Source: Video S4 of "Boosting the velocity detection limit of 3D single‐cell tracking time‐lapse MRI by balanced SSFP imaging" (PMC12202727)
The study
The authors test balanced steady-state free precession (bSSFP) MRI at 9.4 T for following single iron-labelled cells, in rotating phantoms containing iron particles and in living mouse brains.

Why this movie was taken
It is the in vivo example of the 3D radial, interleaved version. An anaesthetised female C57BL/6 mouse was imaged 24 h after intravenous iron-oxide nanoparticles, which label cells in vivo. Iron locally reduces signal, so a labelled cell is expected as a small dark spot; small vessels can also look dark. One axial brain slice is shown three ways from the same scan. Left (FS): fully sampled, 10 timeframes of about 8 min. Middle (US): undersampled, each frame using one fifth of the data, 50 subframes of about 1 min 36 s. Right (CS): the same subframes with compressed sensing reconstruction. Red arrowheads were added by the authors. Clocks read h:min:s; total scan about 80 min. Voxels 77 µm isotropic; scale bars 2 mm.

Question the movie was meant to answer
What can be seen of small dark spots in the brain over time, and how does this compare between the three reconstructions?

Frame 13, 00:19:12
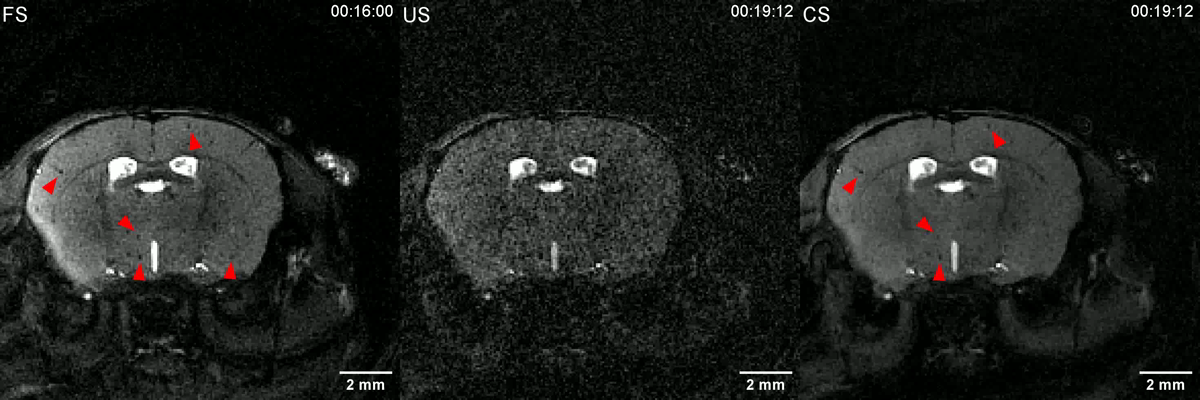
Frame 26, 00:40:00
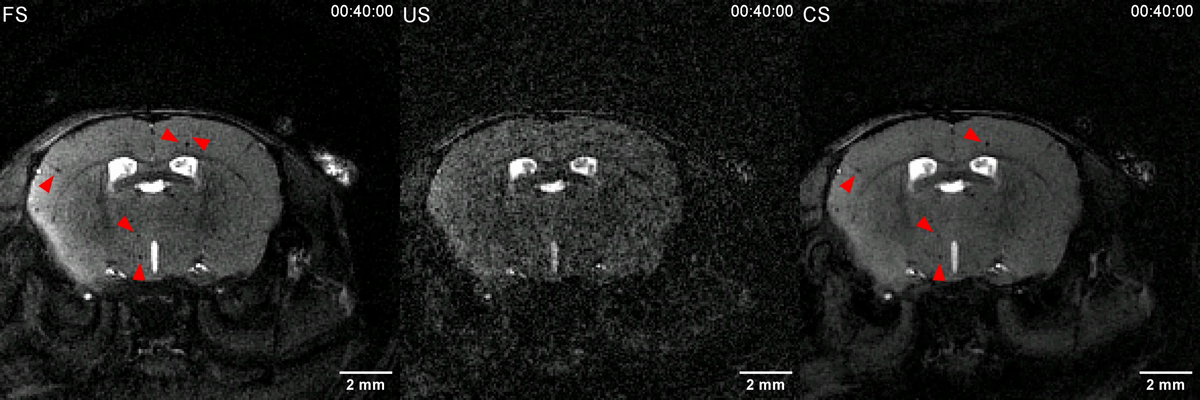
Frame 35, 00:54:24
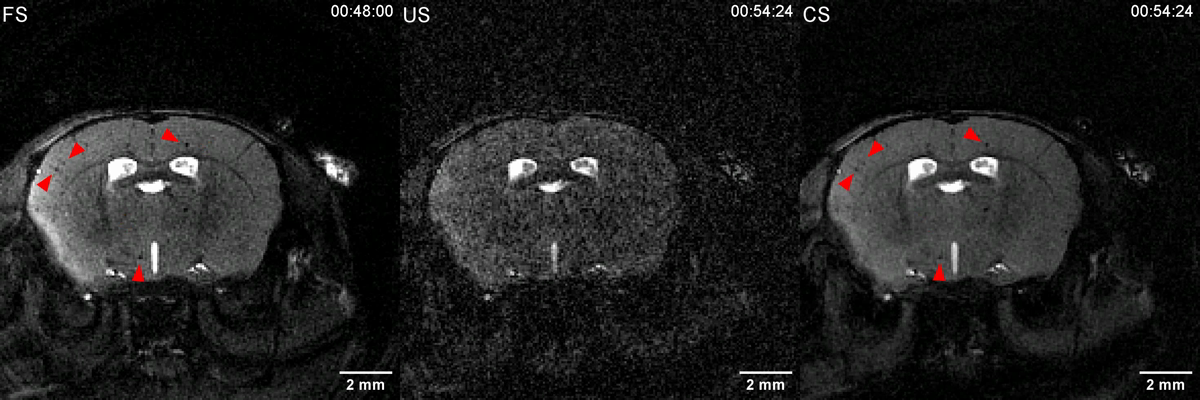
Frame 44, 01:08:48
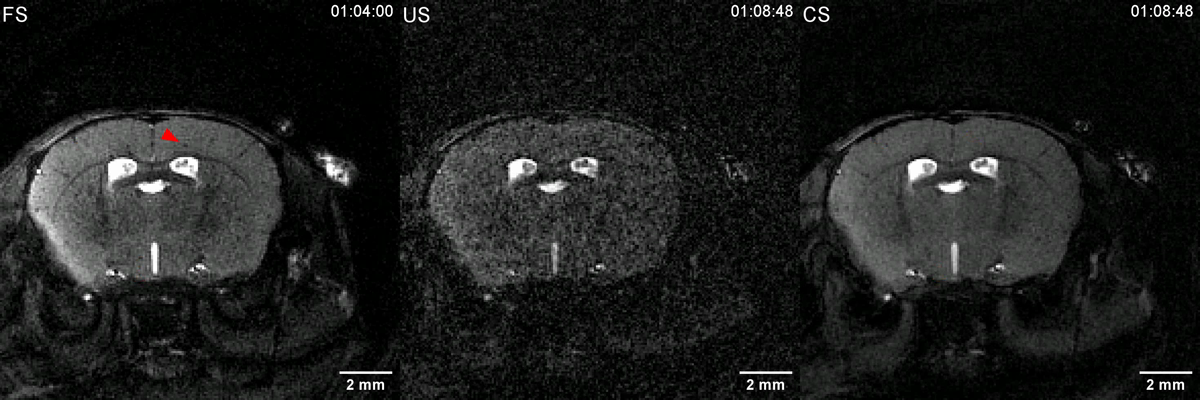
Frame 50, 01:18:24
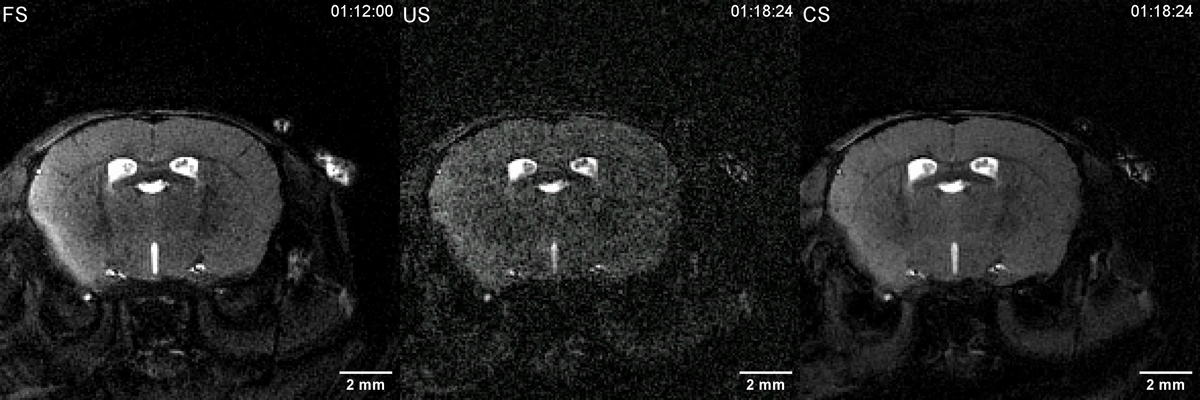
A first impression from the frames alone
Dark spots thin out across the whole section late in the scan, not only at marked sites. Seen: early FS timeframes have many compact spots in cortex and midline thalamus. From 01:04:00 few remain and no mark survives the last timeframe. Cells far apart should leave independently, so a shared cause is suggested. Inference: fewer arrests as anaesthesia changes flow or temperature, depletion of circulating labelled cells, or a loss of sensitivity to iron.

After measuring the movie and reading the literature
A few dark brain spots vanish during scanning
In one slice of one mouse brain scanned for 80 minutes, seven small dark spots clearly changed, five disappearing at different times and two appearing, which is too few to show a real overall decline or its cause.

The tests that would settle this claim cannot be run on this movie: spot counts through the whole 3D volume, the second 3D mouse, unlabelled mice, a static iron standard, and logs of temperature and breathing. The one other in vivo movie goes the other way, with more dark spots late than early (40 against 28), though moving bands and rising noise spoil that comparison.

The reader saw dark spots thin out over the whole section. By eye the early images do show more spots in midline thalamus and cortex than the last two. Tracing the listed sites leaves seven spots that clearly change: five are lost and two gained. That split is compatible with chance. They were chosen by hand after the test, so even this count is soft.

Differencing early and late images favours loss. Early-only spots outnumber late-only ones 7 to 2 in the fully sampled images and 7 to 1 in compressed sensing. Midline thalamus gives 6 to 0 and 4 to 0, and the cortical strip 5 to 1 in both, at a lower threshold. For these two regions the true frame order is the most extreme of 20 splits. Some of these peaks are late brightening rather than lost dark spots, and that was not removed from the totals.

Other measurements speak against a general decline. Plain counts fall little or not at all. Comparing blocks 2-3 with 6-7 gives 4 lost and 6 gained. Compressed sensing is balanced over the whole mask at the lower threshold, 12 to 11, and deep tissue outside the midline goes the other way. So "across the whole section" is not supported.

Nor is a shared cause shown. The spots go at different times, after block 1, 2, 5 and about 6. Reduced sensitivity is not excluded: weak synthetic spots are recovered less often late in compressed sensing, and the authors note banding in the last timeframes. Strong synthetic spots are recovered throughout, but they test noise, not iron contrast. Anaesthetic, depletion and drift are untested.

The paper shows spots that come and go and says cells may be carried off (Figures 7-9), but gives no count against time. The nearest opened work already reports that about half of such spots last one or two frames. Ordinary turnover of few cells is the most likely reading.

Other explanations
Loss of sensitivity (noise, banding or frequency drift) (about 25%). For: weak synthetic spots are recovered less late in CS; the paper says slight banding occurred especially in the last timeframes. Against: the lost spots are mostly strong and 60% spots are recovered at 0.98-1.00; losses are at different times; local signal at four lost sites is 0.95-1.01 late/early, the fifth not measured. Synthetic spots test noise, not iron contrast; there is no static iron standard in the scan.
Fewer arrested cells under ketamine/xylazine (about 12%). For: this scan used ketamine/xylazine; PMC12484078 found fewer lymph-node monocytes with it. Against: one mouse, no physiological trace, temperature and respiration stated to be kept physiological, losses not together.
Through-plane drift (about 6%). For: in-plane drift spans 0.26 voxel. Against: it should add spots as well as remove them; through-plane not measurable here.
Depletion of circulating labelled cells (about 4%). Against: scan is short relative to 24 h since injection; no blood count.
Oxygenation change in dark venous cross-sections (about 3%). For: ketamine/xylazine makes veins conspicuous (PMC7154782). Against: the measured vessels do not fade away.

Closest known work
Nearest: PMC6015069 (opened, selected passages). Same: time-lapse MRI of iron-labelled cells in mouse brain, 253 +/- 29 events in naive mice, 52% short, 26% long stationary, 22% moving, so spots that come and go are known; 6 +/- 1 false events in unlabelled mice. Different: GRE, isoflurane, no within-scan trend in the passages read. What is left as new: only a possible imbalance of losses over gains, 5 to 2, in one slice.
PMC13731571 (opened, passages): similar scans under isoflurane for 2 h 44 min; no within-scan trend in the passages read.
PMC12484078 (opened, passages): fewer lymph-node monocytes after ketamine/xylazine, not isoflurane; other organ and readout.
PMC7154782 (opened, passages): ketamine/xylazine darkens veins and its effect fades during a scan; no cells.
PMC3560007 (abstract only): frequency drift in long SSFP scans.

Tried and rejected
Display-resolution counts and the first native-resolution counts were dominated by skull edge, ventricle rim and fimbria (overlay). Pooled masking of arrowheads hid sites; later runs masked them per frame. Single-frame tests had poor recovery of weak spots in FS (0.07-0.17), so their null results are weak too. The first difference test (US panel 14/5) included sites outside tissue and is not relied on; US is also the same data, not a replicate. A difference peak can come from late brightening as well as from early darkness; I checked this only in the listed traces of a check, not in every comparison or in the split null of a check. Earlier wording that noise is steady, that the decline is gradual, and that 5-10 sites carry it is withdrawn. FS changes mainly once per five frames, so there are ten independent FS images.

